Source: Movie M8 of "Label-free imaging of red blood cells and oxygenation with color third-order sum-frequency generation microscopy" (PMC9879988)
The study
The authors develop a label-free microscopy method for blood. Two overlapped femtosecond beams (1030 and 1320 nm here) give three signals at once: two third-order sum-frequency signals (about 370 and 402 nm) and third-harmonic generation (about 440 nm). Such signals arise at interfaces and optical heterogeneities; the wavelengths lie around hemoglobin's Soret absorption band.

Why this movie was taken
To test the method in deep tissue. A live, anaesthetised, twelve-month-old casper (depigmented) zebrafish was imaged from above the telencephalon, with no dye or fluorescent label; signals were collected back through the objective. It is a single-panel colour composite of the three channels; which colour is which channel is not stated for this movie. Frames are successive depths, not time points: printed z runs from 248 to 640 µm, in 2 µm steps. Twelve stacks with excitation power raised with depth were stitched, and brightness was renormalised with depth. The skull lies at about 150–180 µm; 250–650 µm is given as telencephalic parenchyma. A scale bar is at bottom right; its length is not printed (50 µm in the related figure, unconfirmed here).

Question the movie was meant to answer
What structures and colour differences can be seen at each depth, and how does the image change with depth?

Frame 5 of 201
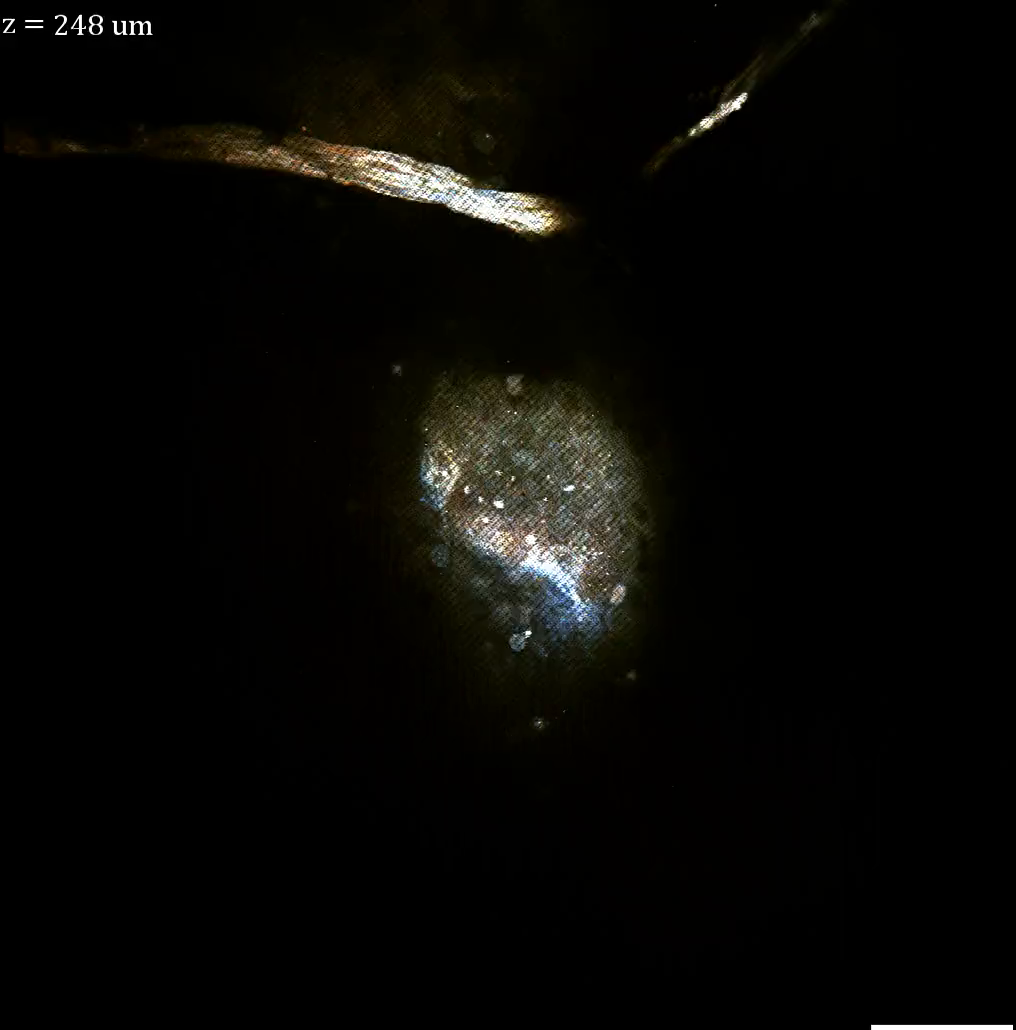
The adult zebrafish telencephalon is packed with neurons, glia and neuropil. It is everted, so its dorsal surface is a ventricular lining of radial glia under a thin, fluid-bordered roof and meninges. Vessels carry nucleated, hemoglobin-rich red cells through it. With no label, contrast comes from lipid membranes, myelin, granules and other optical interfaces, while uniform fluid stays dark. Hemoglobin's Soret absorption can shift the balance of the three signals, so blood may stand out by channel ratio as well as shape. The series descends through one living brain, so changes between frames mean new anatomy rather than events in time.

At this depth, below the skull, the focal plane probably just grazes the top of the brain or its coverings: an isolated, finely granular island of tissue sits in a nearly signal-free surround, likely fluid, though weak collection could add to the darkness. Its strong curved border and the adjoining zone with a different channel balance suggest a membrane or tissue boundary cut obliquely. Scattered rounded bodies may be cells, but their identity is open. Nearby, a lengthwise-streaked band and a thinner strand could be nerve bundles, meningeal fibres or vessels. Channel balance varies even along the band, so it alone does not identify blood.

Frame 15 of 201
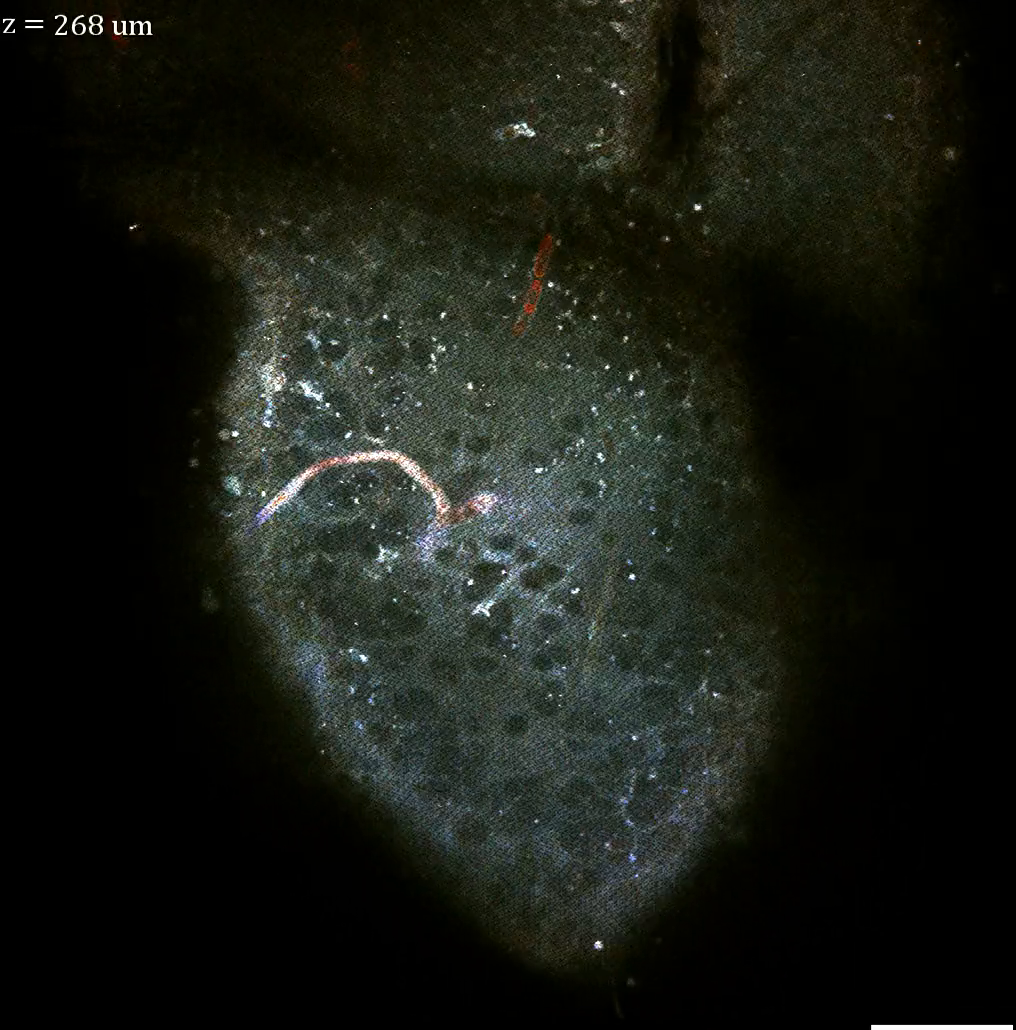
The focal plane has cut through the brain's convex surface into cellular tissue. The earlier island was the crown of a dome, since its outline widens steadily over 20 µm of depth and joins neighbouring tissue that is divided by a dark cleft, perhaps a midline fissure. The strong mesh near the crown fades within about 10 µm while a rim lingers on one flank, as expected of a surface lining or meninges cut obliquely. The streaked band disappears by this depth, so it lay over the groove, outside the parenchyma.

Inside, many dark rounded bodies are probably neuronal somata, whose interiors scatter little harmonic signal compared with the lipid-rich neuropil around them. A few bright-rimmed cells could be glia or granule-bearing cells. A smooth tube arches in from the flank and forks, suggesting a small vessel. A separate beaded segment with a strongly shifted channel balance is a better candidate for a capillary holding single-file red cells, consistent with Soret absorption.

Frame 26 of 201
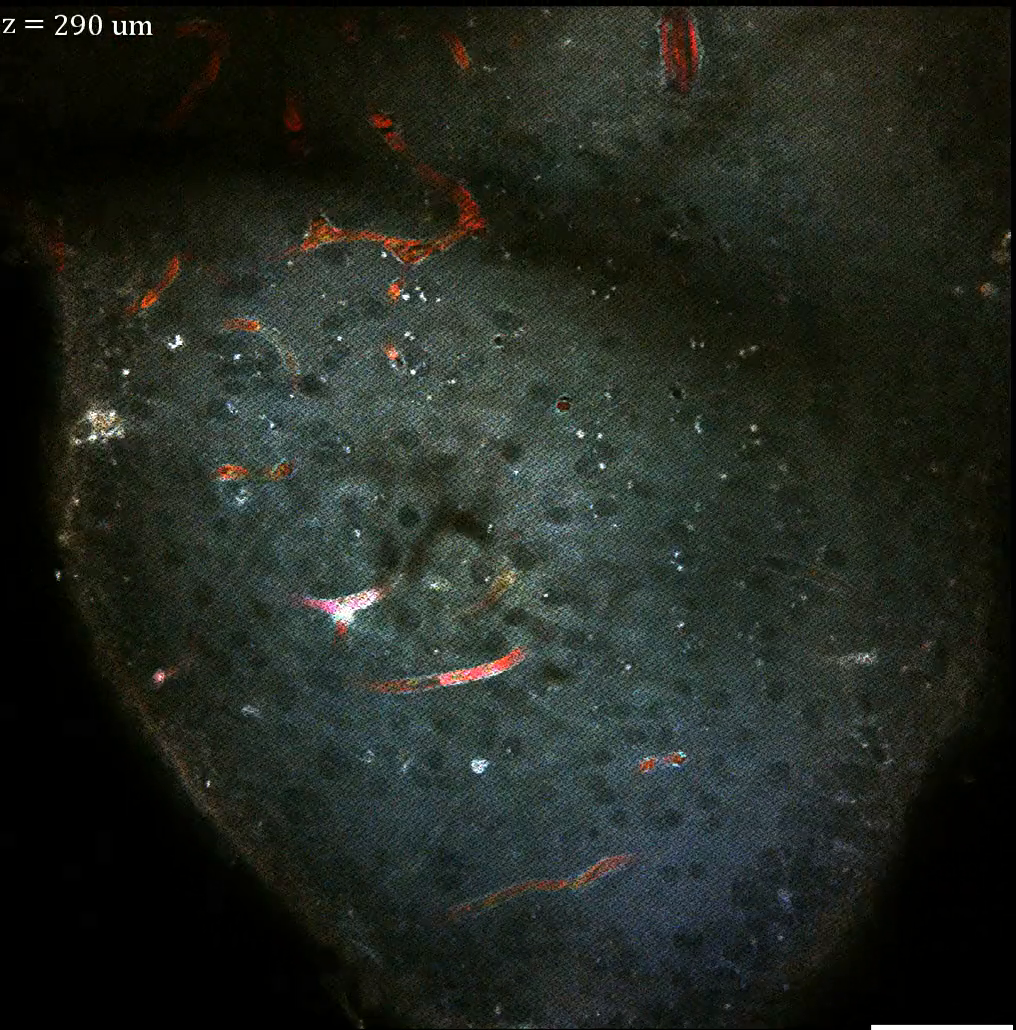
The outer telencephalon is threaded by a capillary network supplying its neurons and neuropil. Over this 22 µm many short vessel segments come into focus, most sharing the strongly shifted channel balance of the earlier beaded one, as expected if hemoglobin sets the ratio. The smooth arched tube now looks equally vascular: followed down, its limbs separate, and the inner one reaches a Y-shaped junction whose branches carry the blood-like balance. Another capillary turns to plunge vertically, leaving a small round cross-section.

A winding, branched vessel follows the groove between the dome and neighbouring tissue, and a wider one with lengthwise streaks, possibly moving red cells, lies at the putative midline cleft.

Beside the Y-junction, a dark bent band underlies the vessel segment seen at 272 µm, so it is probably a shadow from absorption or scattering by overlying blood. The dome keeps widening, and its dark presumed somata look sparser near the centre, where neuropil probably predominates.

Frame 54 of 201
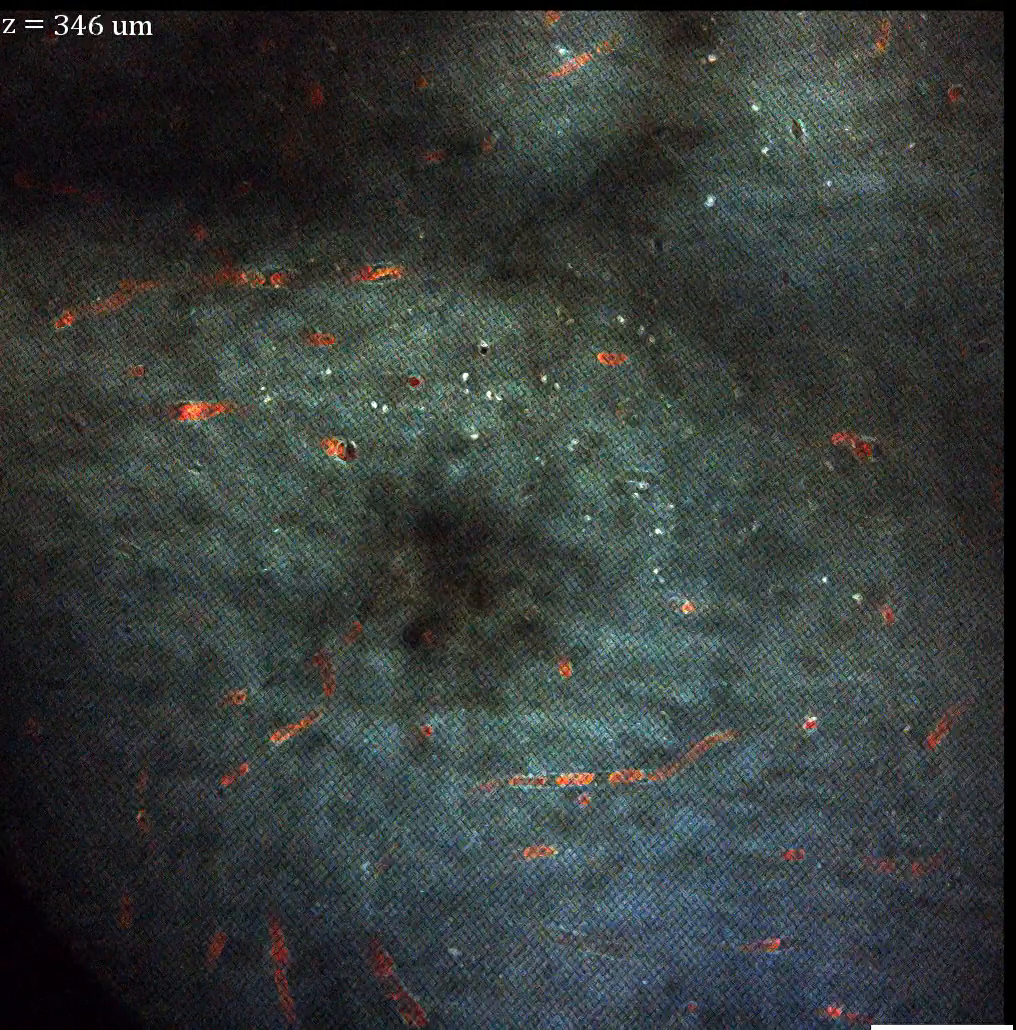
The telencephalon's blood supply shows here as a branching system entering the tissue from its grooves. Followed down, the wide midline vessel slopes into the groove beside the dome and by about 320 µm meets the outer end of a branch that arches into the parenchyma. That branch probably feeds or drains the dome's interior; flow direction cannot be read from depth slices.

Deeper, capillaries break into blood-like segments separated by gaps, best seen in the long vessel at 346 µm, as expected of single-file red cells with plasma between them. Small round profiles are capillaries running vertically.

The dark central bands grow vessel-shaped and branching by 310 µm, then blur into a patch. Vessels still appear inside it, which favours a shadow from overlying blood over a cavity. Presumed somata lose definition with depth, from lower cell density, weaker contrast, or both, while bright granules persist, their identity still open.

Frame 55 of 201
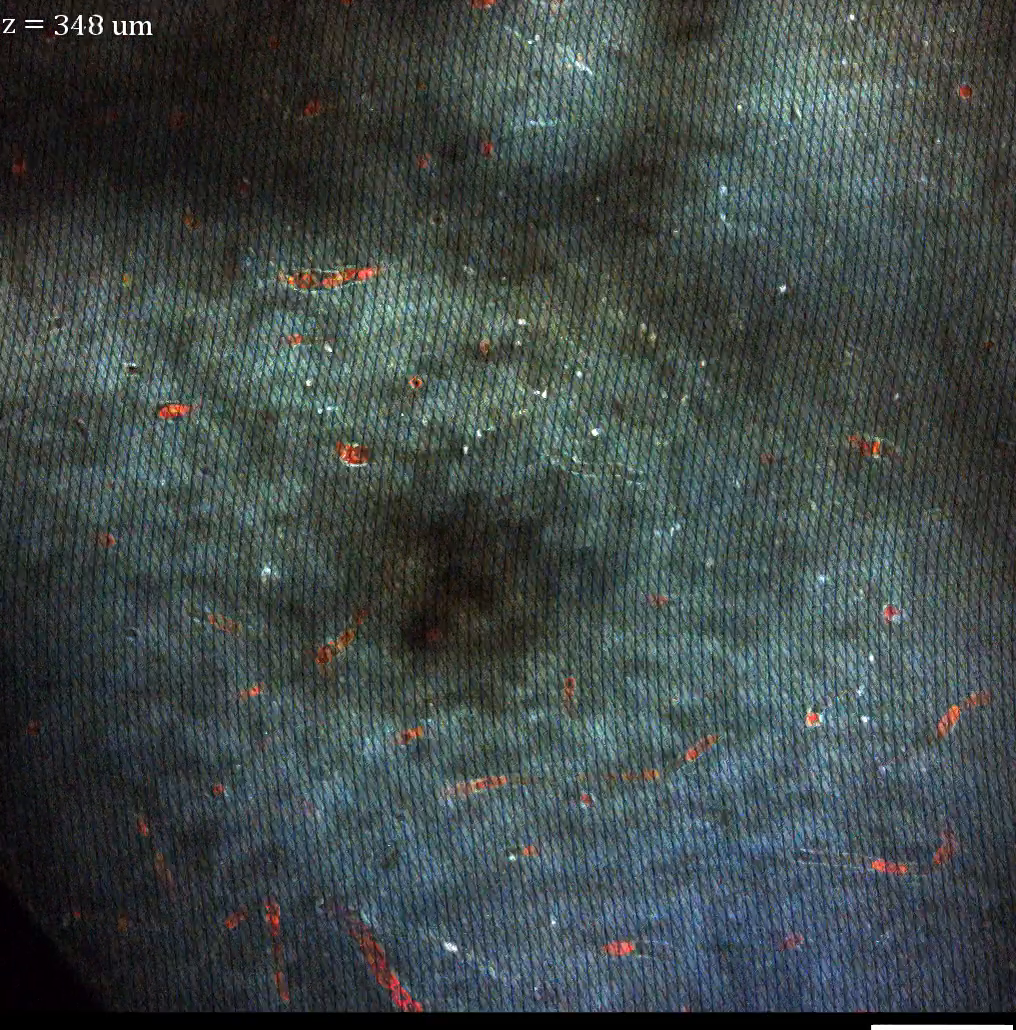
The telencephalic capillaries now show their walls as well as their blood, which strengthens the earlier reading of single-file red cells spaced by plasma. Toward the edge of the tissue, two thin parallel lines enclose a signal-poor lumen, and a blood-like plug fills only part of it before the vessel bends away. The lines are probably the endothelial wall bordering plasma. A vessel near the groove likewise shows a bright outline around several separate bodies, probably red cells.

In the long vessel, filled and faint stretches have exchanged places although only 2 µm separates the planes and nearby vertical capillaries stay put. The abrupt change in background texture and image border suggests a new stack, recorded at another moment, so moving red cells could explain this, as could tilt of the vessel or a change in excitation power.

Similar paired lines beside the bright granules could be a plasma-filled capillary or a myelinated fibre. The central dark patch persists, still with a blood-like profile inside it, consistent with a shadow.

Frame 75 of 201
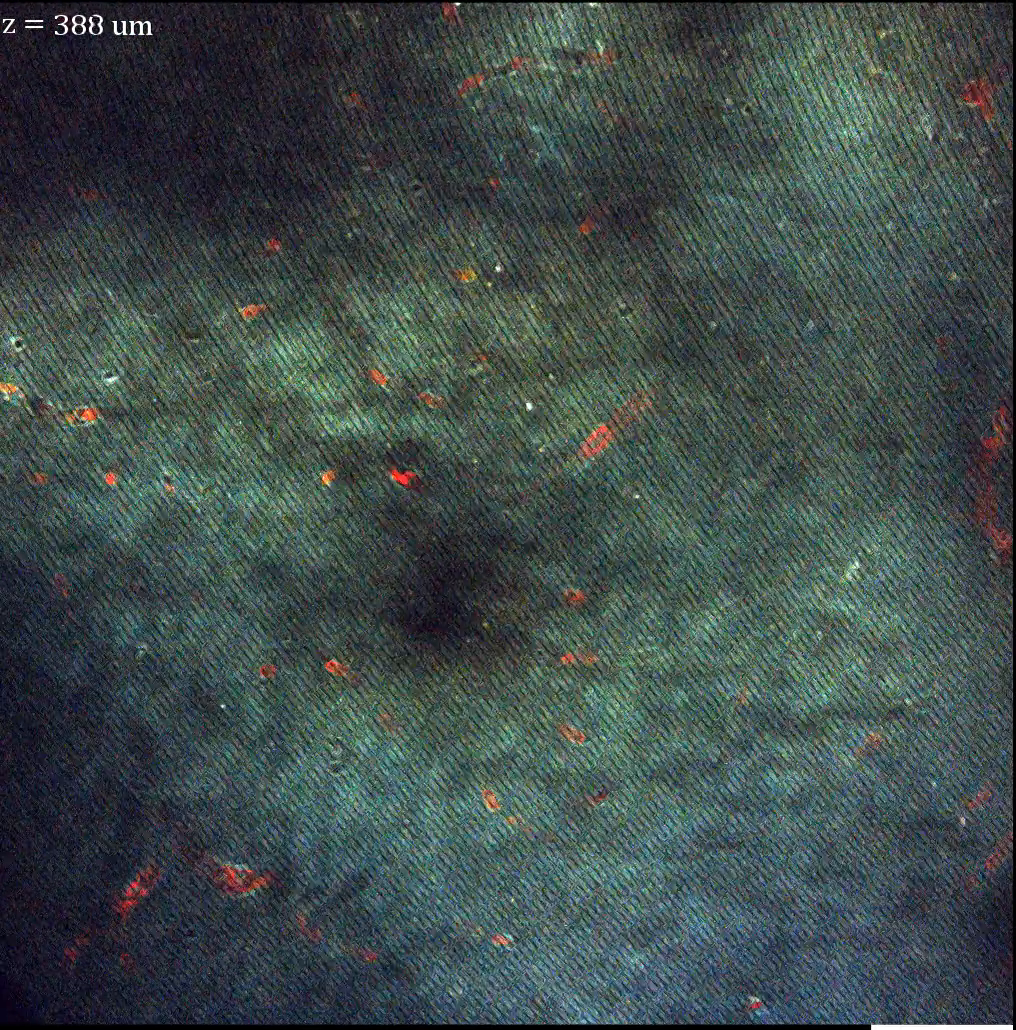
The telencephalon's capillaries link vertical and horizontal routes here, spreading blood through the parenchyma in three dimensions. Beside the central dark patch, one vessel stays nearly in place over 40 µm, so it runs almost straight down. At 354 and 382 µm its cross-section is part blood-like body and part dark lumen, probably a red cell beside plasma. A thinner vessel climbs toward it from the patch side over 354–366 µm and leaves a second profile beside it from about 362 µm, suggesting a side branch. Elsewhere a long capillary arcs through the tissue at 368–374 µm with interrupted blood signal, while wider vessels lie near the dim margins.

A blood-like segment near one end of the paired lines by the granules, at 354 µm, now favours a plasma-filled capillary over a myelinated fibre. The granules become sparse by 388 µm, so they probably occupy a limited layer, although lost contrast could contribute. The dark patch keeps its position, as a shadow from above would. Blood remains distinct by channel ratio at this depth.

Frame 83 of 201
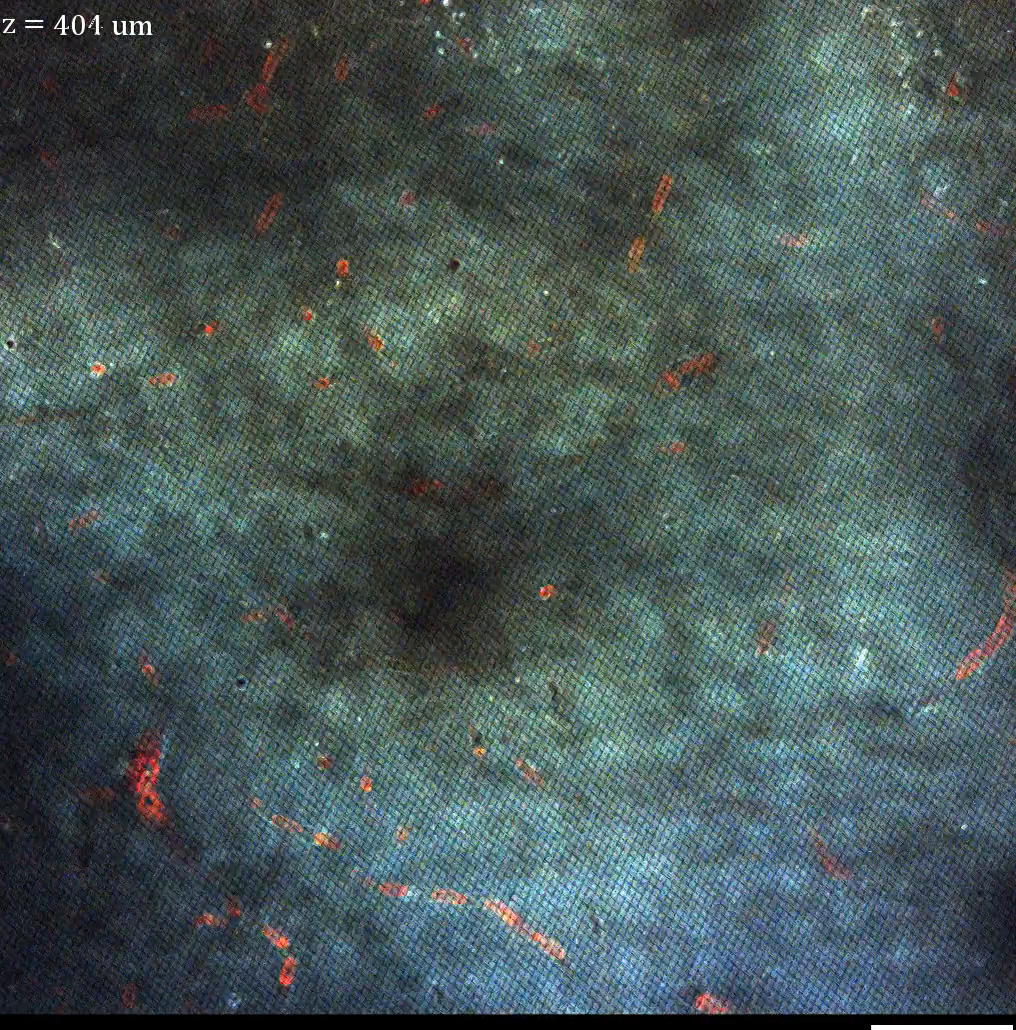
Red cells are probably moving through the telencephalic capillaries while the slices are recorded. Between the dark patch and the near flank, one upright capillary is dark at 390 µm, blood-like at 392, dark again at 394 and blood-like from 396 µm; its neighbour stays blood-like to about 400 µm but is dark at 404 µm. At the edge of the patch away from the groove, pale paired lines hold a blood-like plug at 390–392 and 400–402 µm but none between. Intermittent red cells in plasma-filled lumens explain all three, and strengthen that reading of the earlier paired lines.

The upright vessel beside the patch turns horizontal here: at 390 µm it opens into a wide, curved vessel along the groove side of the patch, whose gaps shift between slices to 398 µm before it fades. The dim strip beside it may be its shadow joining the older patch. Near the near flank, the two wide vessels of 388 µm meet in a fork at 390–394 µm, and a single vessel steepens below it. It is packed with bodies, some ring-like, as expected of nucleated red cells with hemoglobin around the nucleus. The brightness jump at 390 µm probably marks a new stack, so it says nothing about tissue composition.

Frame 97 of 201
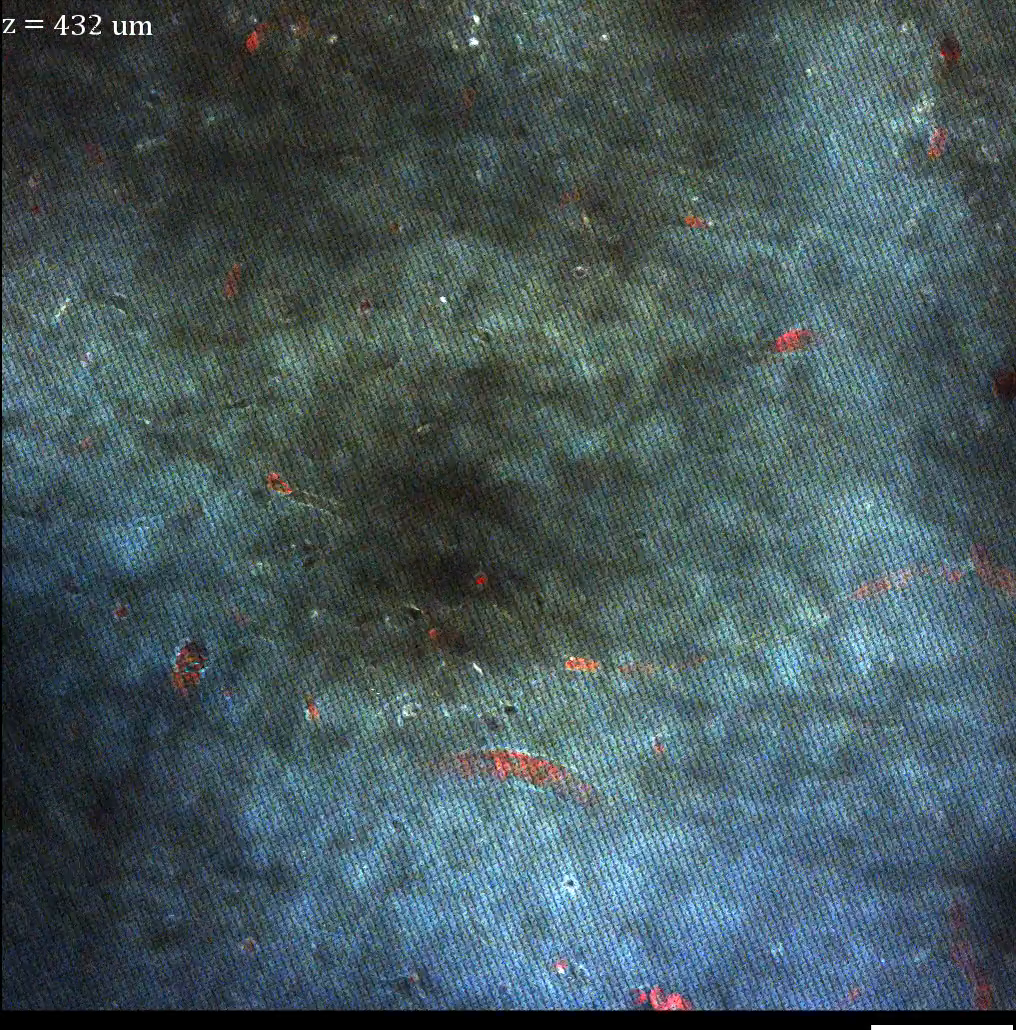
The telencephalon's vessels slope through the tissue here, and their course gives the best evidence yet for shadowing by blood. The vessel between the central patch and the far flank is the outer end of the curved vessel above; it shifts steadily outward from 404 to 432 µm, and at 418 µm a dark strip trails back over where it lay in shallower slices. The forked vessel of the near flank moves inward and shortens to a compact profile, so it is turning steep, and it too leaves a dark tail. Absorption or scattering by overlying blood explains both tails, and strengthens that reading of the patch, which still contains blood profiles.

The long segmented capillary fades within about 10 µm, so it runs nearly horizontally. At 432 µm a wide, arched vessel appears on the side of the patch away from the groove; its tapered, faint ends suggest the plane is grazing its crest. Pale-rimmed capillaries nearby are filled in some slices and dark in others, consistent with intermittent red cells. Granules persist in the tissue beyond the groove but have nearly vanished from the dome, which supports a limited layer there. The overall channel shift at 432 µm probably reflects a new stack.

